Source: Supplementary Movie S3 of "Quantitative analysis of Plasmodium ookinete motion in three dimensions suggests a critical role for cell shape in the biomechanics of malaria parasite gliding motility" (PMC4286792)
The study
The authors film ookinetes, the motile stage of the malaria parasite that forms in the mosquito midgut, in a gel in 3D, track single cells and measure their movement.

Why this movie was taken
It is part of the basic description of movement in the gel assay. Plasmodium berghei ookinetes constitutively expressing GFP, apparently with no drug, are in Matrigel in one well of a 96-well plate. It is an Imaris rendering: white spheres appear to be the tracked positions of the parasites, not their shape; lines are tracks coloured by time (blue/purple early, yellow late). Methods: confocal stacks 40 µm deep, 2.5 µm steps, every 2 s for 10 min. The printed clock runs from 0 to 1 min 59 s over 120 frames, which does not match, so real timing is unsure. Scale bar 50 µm.

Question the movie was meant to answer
What paths do ookinetes follow through a 3D gel, and how do they differ between cells?

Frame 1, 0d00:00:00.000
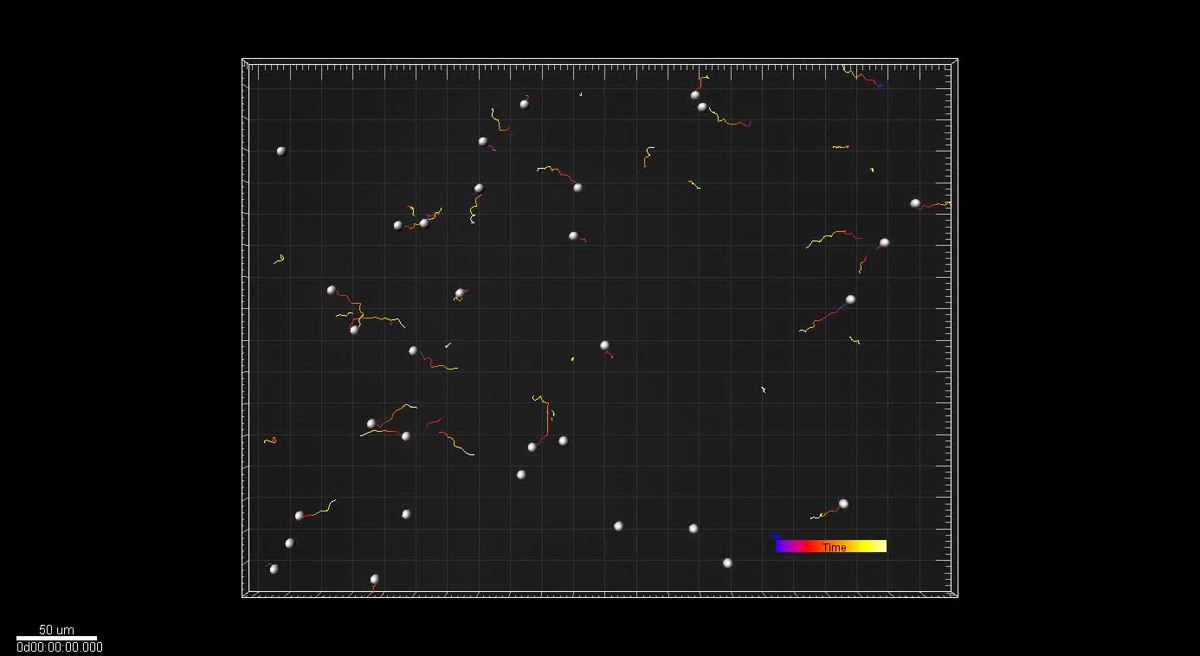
Ookinetes are banana-shaped, motile cells about 10 µm long that must leave the blood meal and cross the mosquito midgut wall to become oocysts. They have no cilia and do not crawl by changing shape. In related parasites and in ookinetes, an actin-myosin motor beneath the plasma membrane drives surface adhesins rearward, pushing the rigid cell forward, apical end first; ookinetes lacking the adhesin CTRP cannot move forward (PMC2742896). Matrigel supplies a basement-membrane-like matrix to grip in all directions, so the experiment asks what path this motor produces when the cell is not confined to a flat surface.

At time zero about thirty parasites are scattered through the gel, facing no common direction. Their later paths are already drawn, so the frame previews behaviour rather than showing motion. Many cells will travel some 20–40 µm net, several body lengths, on persistent but wavy courses that point in different directions, arguing against a shared drift or a strong common cue. Others have short, folded paths, and several have no visible track: they may be immotile, poorly tracked, or moving mainly in depth. Tracks without a sphere probably belong to cells detected later. The waviness could be corkscrew motion seen in projection, since wild-type ookinetes glide helically in Matrigel in other work (PMC2742896, PMC3402405), but irregular turning would look similar.

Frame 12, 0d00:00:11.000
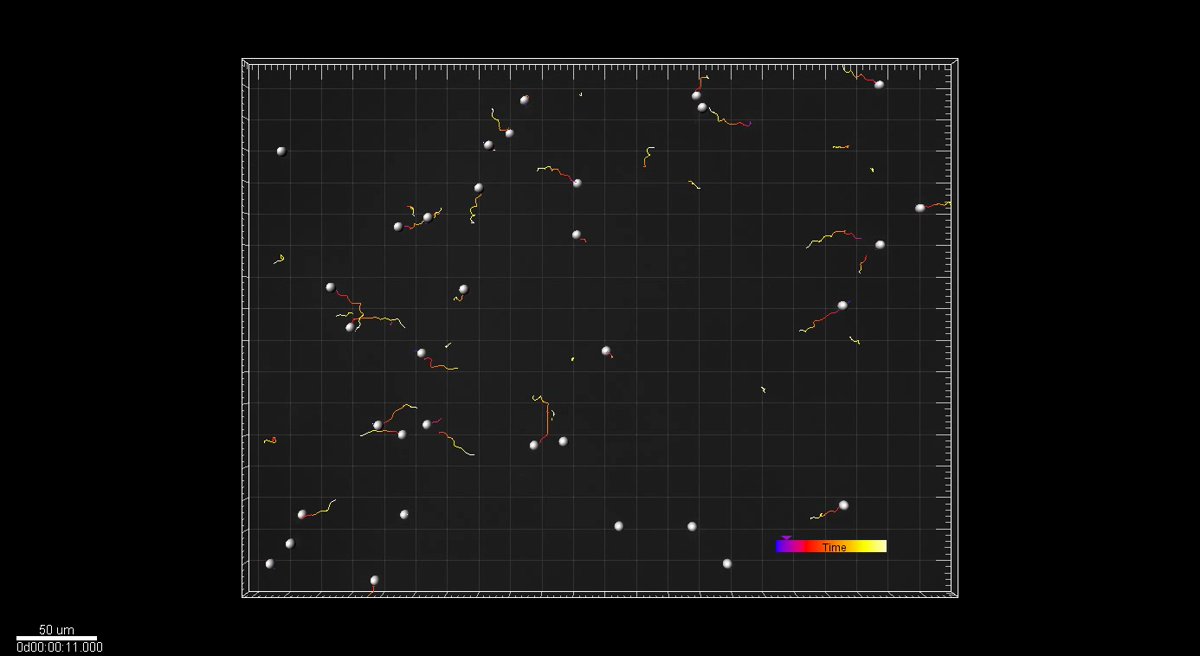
The ookinetes are now gliding, each driven by its own motor along its own heading. The fastest cells, one right of centre and one left of centre, advance about 5–7 µm, roughly half a body length, in opposite lateral directions. That argues against gel flow or stage drift. They follow their tracks in small successive steps, as expected if adhesins are continually engaged, drawn rearward and released.

Other cells move only 2–4 µm, and several barely change position, so motility already differs within one well. Those that stay put could be non-gliding, poorly anchored or moving in depth.

Taken literally, the clock gives about 0.5 µm/s for the fastest, well above the roughly 0.1 µm/s typical of ookinetes elsewhere; about 5 s per frame, matching a 10-minute recording, would fit better.

Three cells appear at the start of existing tracks, supporting later detection, and one trackless cell vanishes; these probably reflect tracking or movement in depth, not birth or death.

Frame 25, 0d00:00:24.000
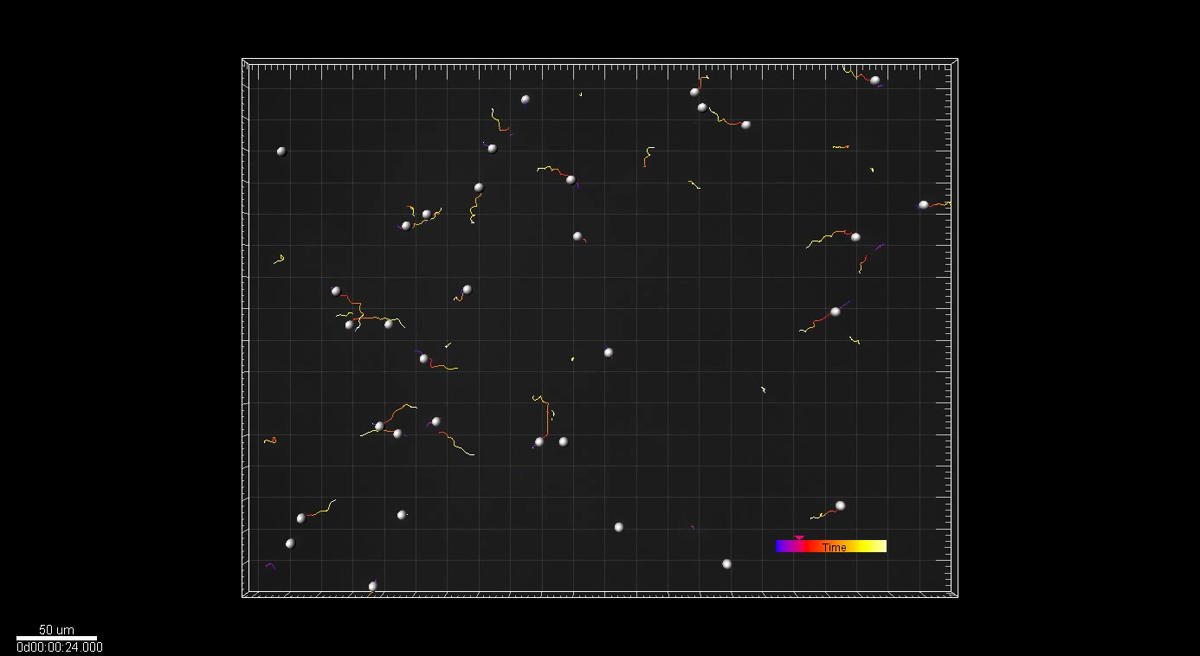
The motile ookinetes keep gliding on largely unchanged headings, as expected if each cell's actin-myosin motor keeps working from one set apical end. The fastest, near the right side, advances about 6 µm along a nearly straight stretch, and a cell left of centre goes a similar distance the opposite way. Others cover 3–5 µm, while several stay in place.

Staying put is not always permanent failure: one of these cells, in the upper left-centre, has a longer path still ahead of it. It may be pausing before its adhesins gain traction, or moving in depth, invisible in this view.

Three more positions appear and four are lost. One lost cell, at the right, was heading toward the start of a later track, and another disappears beside one. These are probably the same cells lost and re-detected, which refines the earlier reading of late tracks as newly detected cells: track number and length may misstate how many ookinetes move, and how far.

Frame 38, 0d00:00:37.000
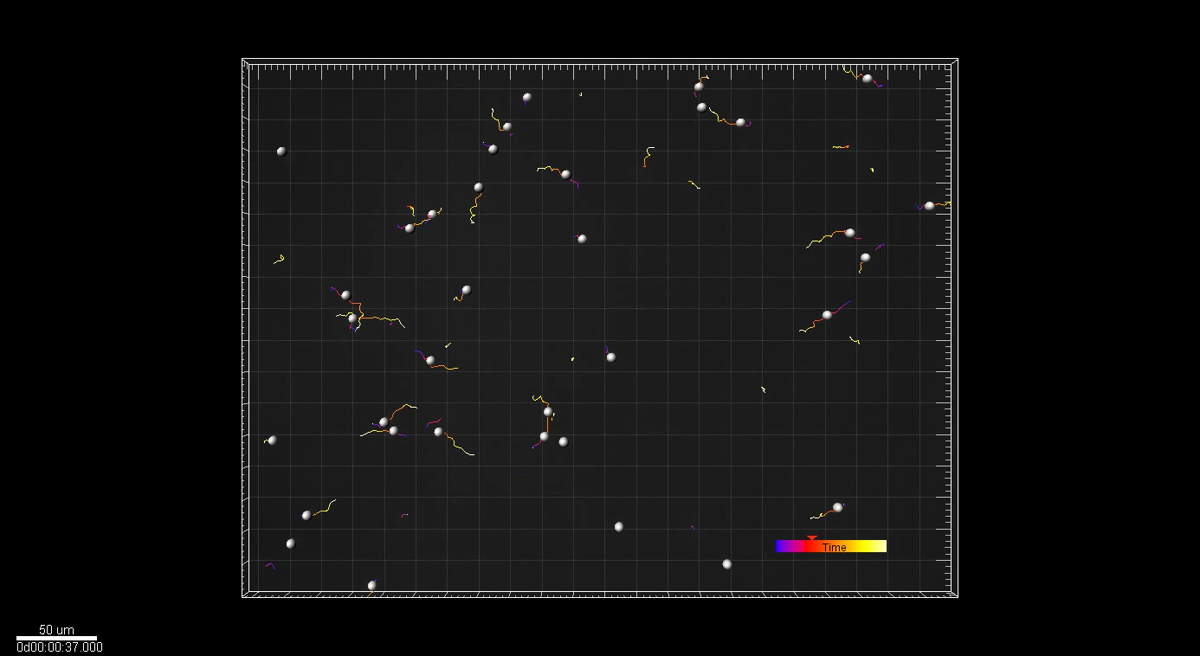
Most gliding ookinetes keep making headway, so their motors seem to stay engaged rather than firing in brief bursts. A cell at left-centre advances about 6–7 µm and the right-hand leader about 6 µm in the opposite lateral direction, while many others make 3–5 µm. Two neighbours at lower left close from about 12 to 8 µm in projection. As they near, one swings about 60° off its earlier course, to the side away from its neighbour, while the other broadly holds its heading. The neighbour may deflect it, but this could equally be a bend in a naturally wavy path, and their depths may differ. Local gel movement would probably carry both the same way, so each cell is more likely pulling on the matrix for itself.

An upper-left cell that moved at first has come to rest, and the upper left-centre one with a path ahead of it still pauses. In the unrendered GFP recording of this well the latter is a compact, steady spot, suggesting that it stands end-on without travelling far.

The parasite lost earlier at the right reappears at the start of the later track; in that recording it had only blurred, so re-detection is well supported. At lower left-centre, one position drops out and another appears about 9 µm away. Both cells are visible there, blurred, in the GFP recording, so the newcomer is a neighbour rather than the same parasite.

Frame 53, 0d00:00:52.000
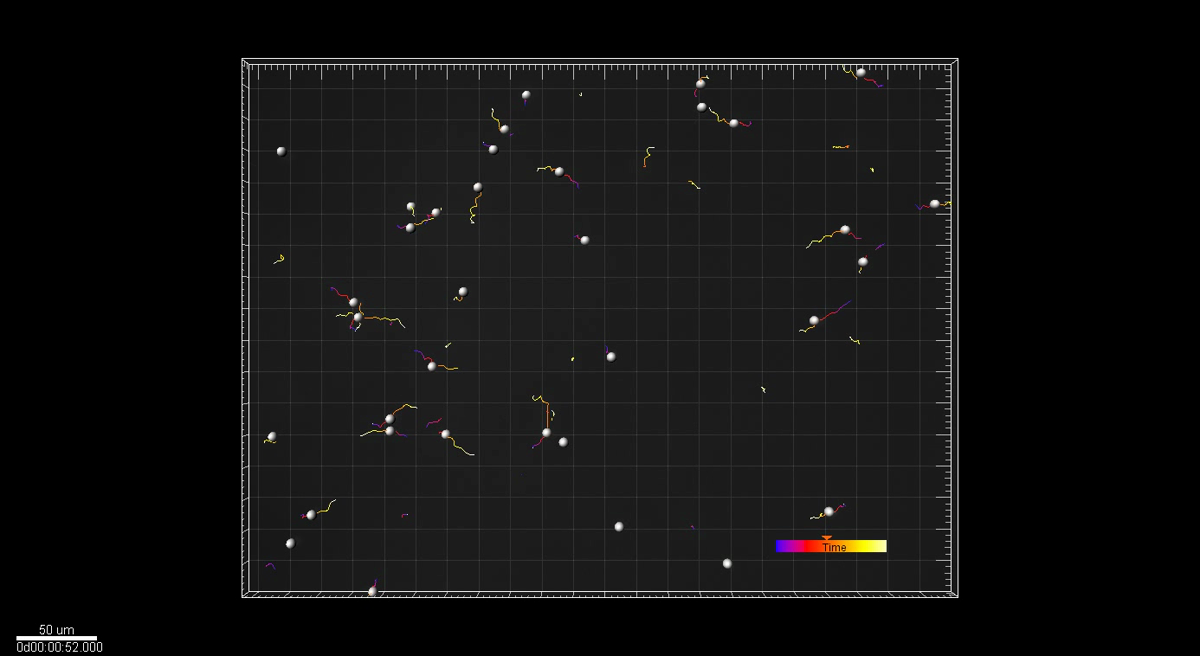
Most gliding ookinetes are still driving themselves forward, but some now stop. A central cell that had gained about 3 µm in the previous interval holds its position, as does the upper-left cell that came to rest before it. In the unrendered GFP recording both stay equally bright, with an elongated outline lying in view, so they have probably truly stopped rather than turned into depth. The right-hand leader gains about 9 µm, at or slightly above its earlier pace, and a cell at left-centre gains 6–7 µm.

The pair at lower left now lie side by side, about 7–8 µm apart in projection. One keeps its original heading and the other its new diagonal course; they neither stick together nor stop. Direction can be revised without stopping elsewhere too: a cell below left-centre makes about 4 µm as it reaches a bend in its path, which could be real turning or one phase of a helical path. The upper left-centre cell still holds position.

Near the lower centre, one of two neighbouring positions disappears, while the other's track continues as a straight segment of about 17 µm toward the vacated spot. The GFP recording shows two blurred cells there at once, so the tracker has joined two parasites and that path is not one parasite's run.

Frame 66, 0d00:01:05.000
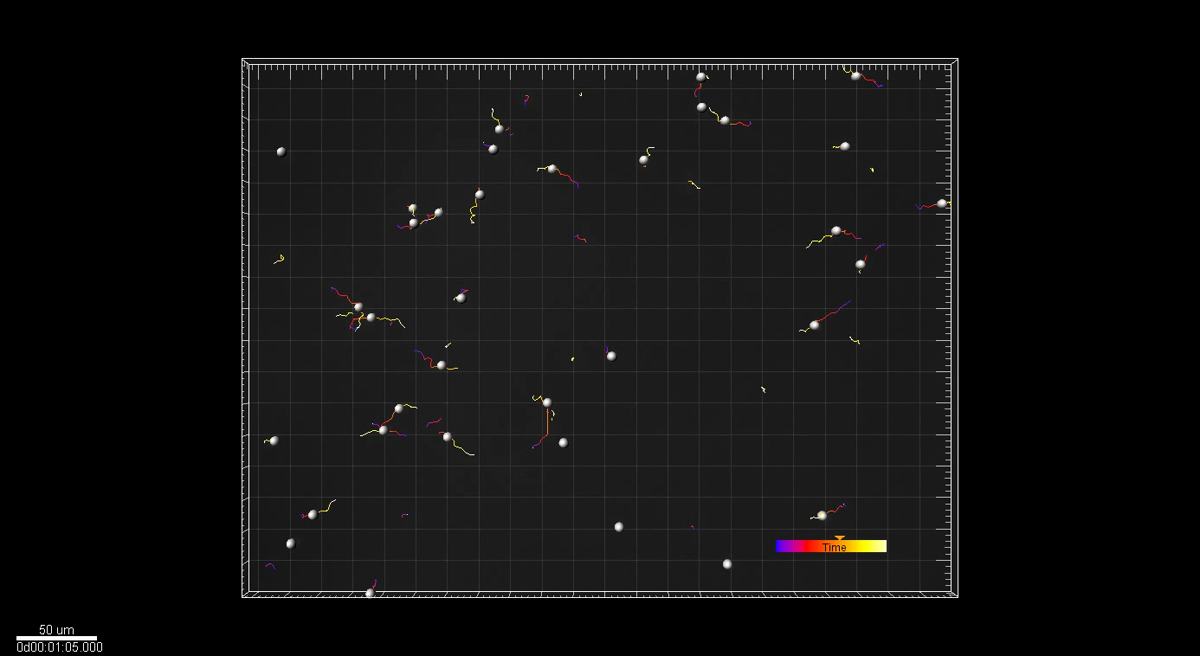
Ookinetes are switching between holding still and gliding, so pausing looks like a reversible state rather than a fixed defect. The upper left-centre cell, stationary until now, sets off at about 1:00 and covers 4–5 µm along its waiting path. In the unrendered GFP recording its compact outline lengthens as it leaves, so it was probably standing end-on and tips into the plane as it starts; renewed traction and rotation may therefore be one event. Another cell farther down at left-centre, which had only shuffled within a few micrometres, shifts about 4 µm.

The right-hand leader slows, making only about 3 µm as its course bends, after almost 9 µm before. Its GFP outline rounds up at the same time, so it is probably tilting toward the depth axis, and part of the slowdown may be motion that this view cannot show. Others keep pace, gaining 6–9 µm.

The lower-left pair separates to about 17 µm, one on its original heading and the other on the course it took up as they approached.

Near the lower centre, one position jumps about 17 µm in a single frame after barely moving. A cell remains at the old spot in the GFP recording, which confirms a tracking link between two parasites.

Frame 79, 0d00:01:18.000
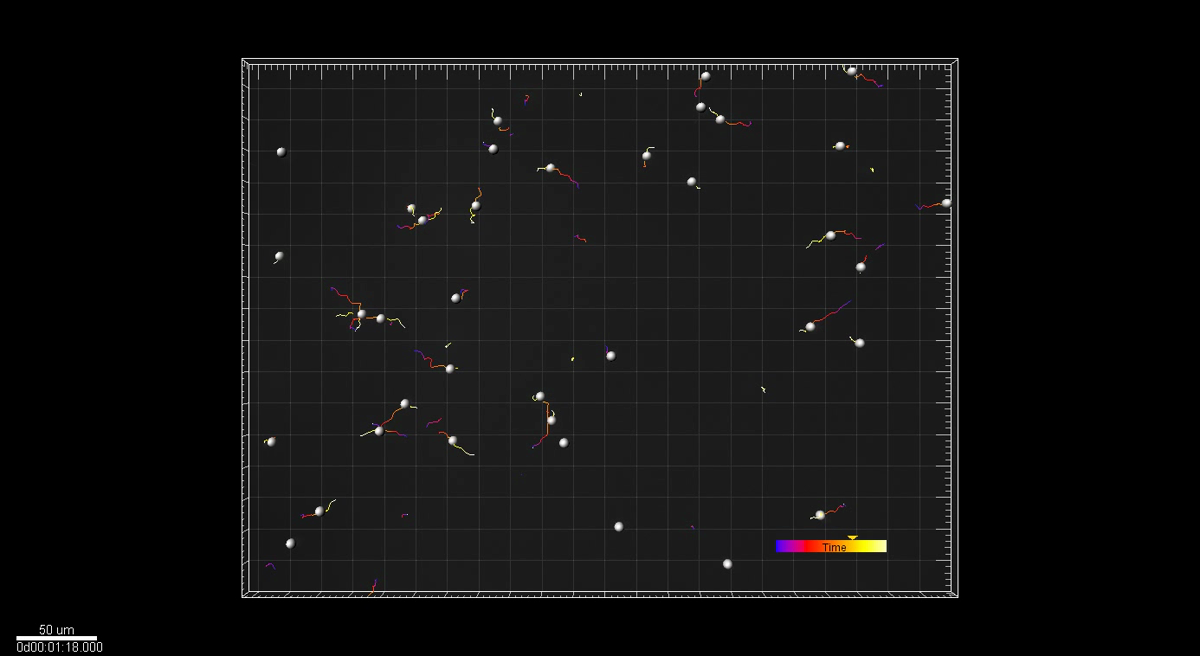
The upper left-centre ookinete that had just restarted keeps going, so its resumption was more than a brief twitch: it gains about 7 µm along a weaving course. The shuffling cell farther down moves only about 3–4 µm and then settles, so not every start becomes a sustained run. Above them, a separate, already slowly moving cell makes about 5 µm while turning sharply onto a new heading. Another cell nearby creeps at first, then speeds up to cover about 6 µm, as if its adhesins were gaining grip, or it were tilting out of the depth axis. Meanwhile the right-hand leader makes only about 3 µm again, so its slowdown in this view persists. The lower-left pair continue apart, to about 23 µm. About eight cells stay fixed; some of them moved earlier, so this group mixes arrested cells with possibly non-gliding ones.

Near the lower centre, the position that jumped now glides about 6 µm at an ordinary pace, as expected of the second cell to which the track passed. A position reappears close to the spot it jumped from, probably the first cell detected again. It is one of four that appear. Two are lost, one at the lower boundary, where it may have left the volume. An upper-right cell drops out briefly and returns slightly farther on, direct support for detection gaps.

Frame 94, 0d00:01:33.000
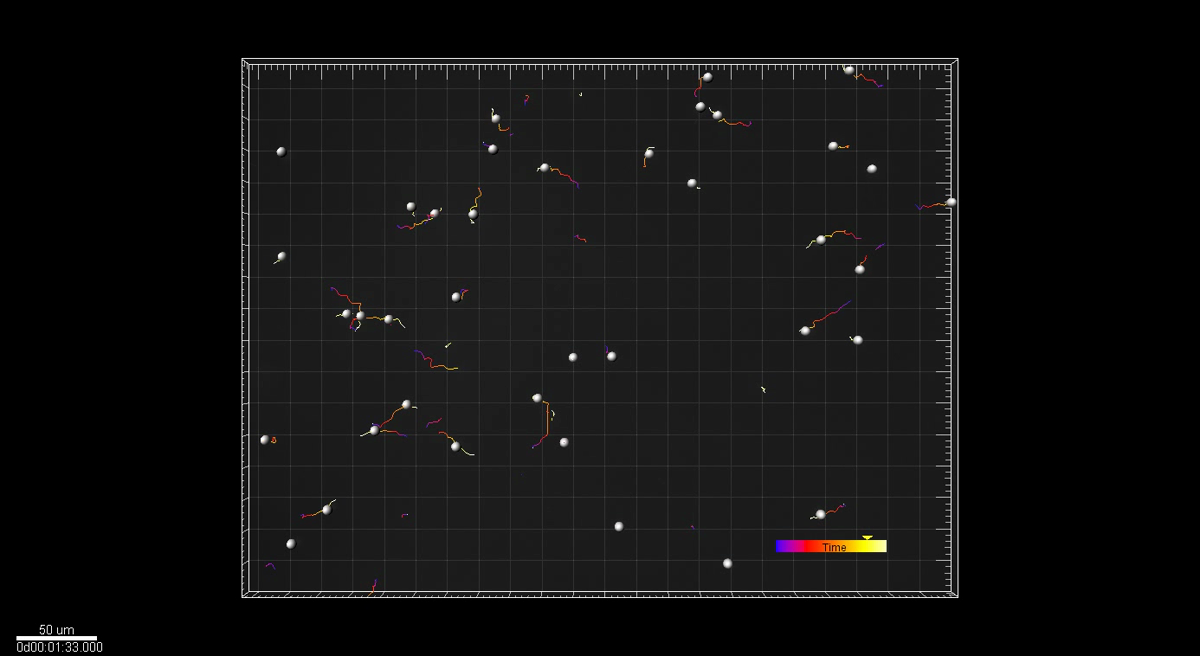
The ookinetes are still gliding, but cells change pace independently, which points to control of motor and adhesion within each parasite. The upper left-centre cell that had crept and then sped up is now among the fastest, covering about 9 µm, and the one to its right, which had restarted after its long pause, gains about 6 µm, so a slow or quiet spell need not limit later speed. The right-hand leader makes about 4 µm. In the lower-left pair, one cell nearly stalls while the other gains about 3 µm; stalling could reflect lost traction or a turn into depth. At the left edge, a cell that had left a tight tangle of track moves about 4–5 µm away from it, in small steps spread over the interval, so gliding can follow a spell of confined looping.

At left-centre, one position becomes two, about 9 µm apart. In the unrendered GFP recording a faint smudge already sits beside the first cell just before, so these are probably overlapping parasites resolving; ookinetes do not divide. Two other nearly static positions appear and two are lost. One of the lost was a steady glider that blurs and dims in that recording, so it probably moved out of focus in depth: the moving count, like the static one, depends on detection.

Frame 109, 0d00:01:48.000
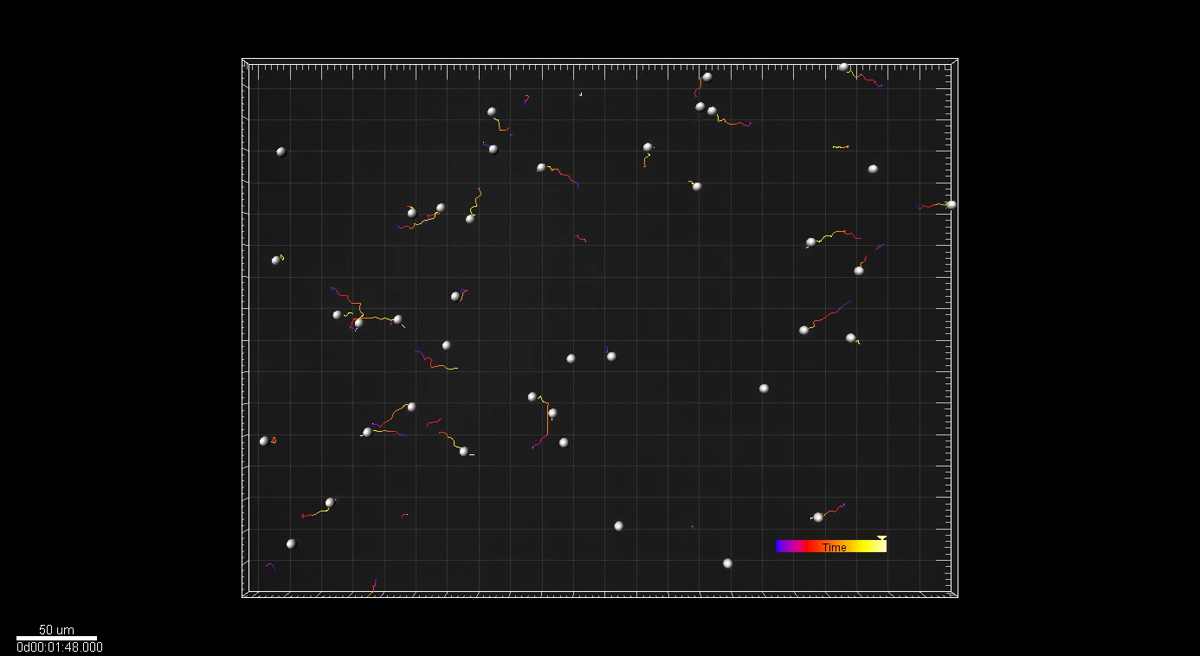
The gliding ookinetes keep powering themselves along separate headings, and the two left-centre positions that emerged together now move about 4–6 µm each on diverging courses, from 9 to about 15 µm apart. That favours two parasites, each with its own motor, over a duplicate detection. Their neighbour and the right-hand cell on the arched path also gain about 6 µm. At lower left, the cell that nearly stalled is moving again, and the pair separates to about 32 µm.

The original right-hand leader, by contrast, gains only about 1 µm toward the end of its straight path. Its GFP image, in the unrendered recording, is now round and dimming, so it is probably tilted end-on and moving away from the focus in depth, though weaker traction could contribute. Several other stationary cells sit at the ends of tracks laid down early, so the group I called non-gliding includes cells that moved earlier; two of these keep a steady, elongated outline in view and seem truly arrested.

Three positions appear and one is lost. One newcomer lies beside the suspect straight link at lower centre and is probably the first of the two joined cells, detected again.

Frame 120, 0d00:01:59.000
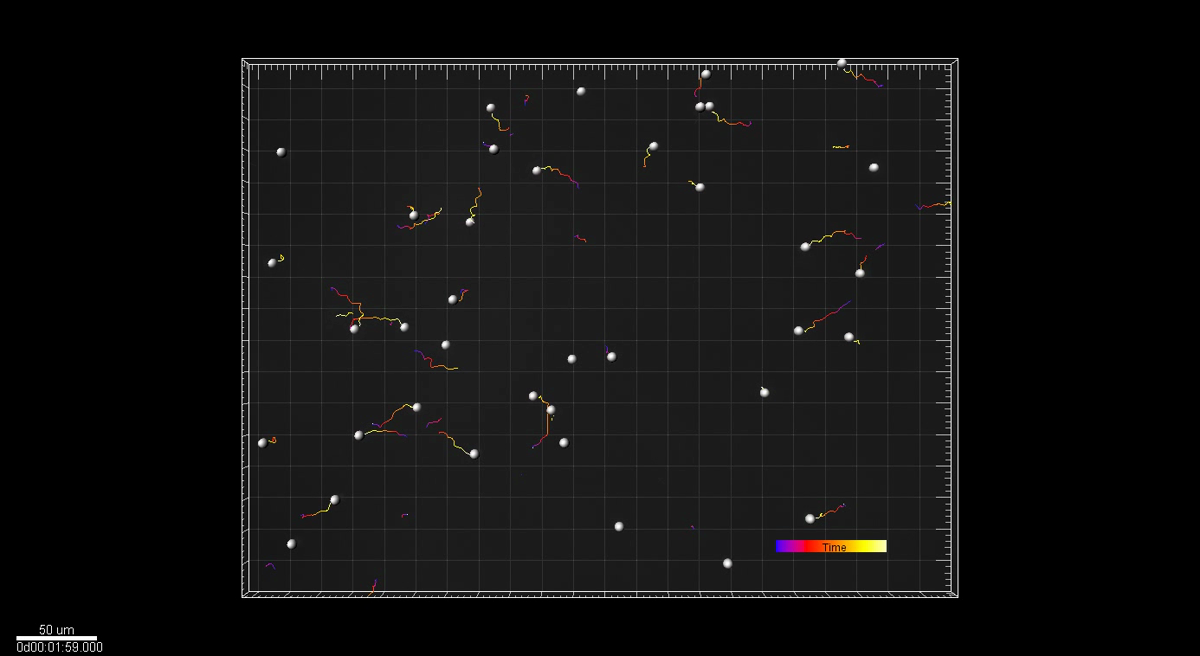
The ookinetes keep gliding to the end, and some that slow can resume. The right-hand leader, which had almost stopped in this view, gains another 3–4 µm while its GFP image in the unrendered recording stays dim and blurred, so it was probably gliding partly in depth rather than switched off. At left-centre one cell covers about 6–7 µm, and one below it about 7 µm. The lower-left pair separates to about 40 µm; the cell that turned during their encounter is back close to its first heading.

A right-hand cell leaves the tracking at the boundary, probably by leaving the volume. Two left-centre positions vanish inside it; both had been fading and blurring in the GFP recording, so they probably moved in depth. About nine cells stay essentially fixed.

Overall, the tracks suggest that each parasite's own motor and adhesion produce mostly persistent, often bent paths through the gel, varying widely in pace, pausing and direction between cells. Moving tracks weave by about 2–3 µm, whereas fixed cells jitter by only 0.1–0.2 µm, so the weaving is more than localisation error. Whether it is truly corkscrew motion cannot be settled from this single projection, and uncertain timing leaves absolute speeds open.

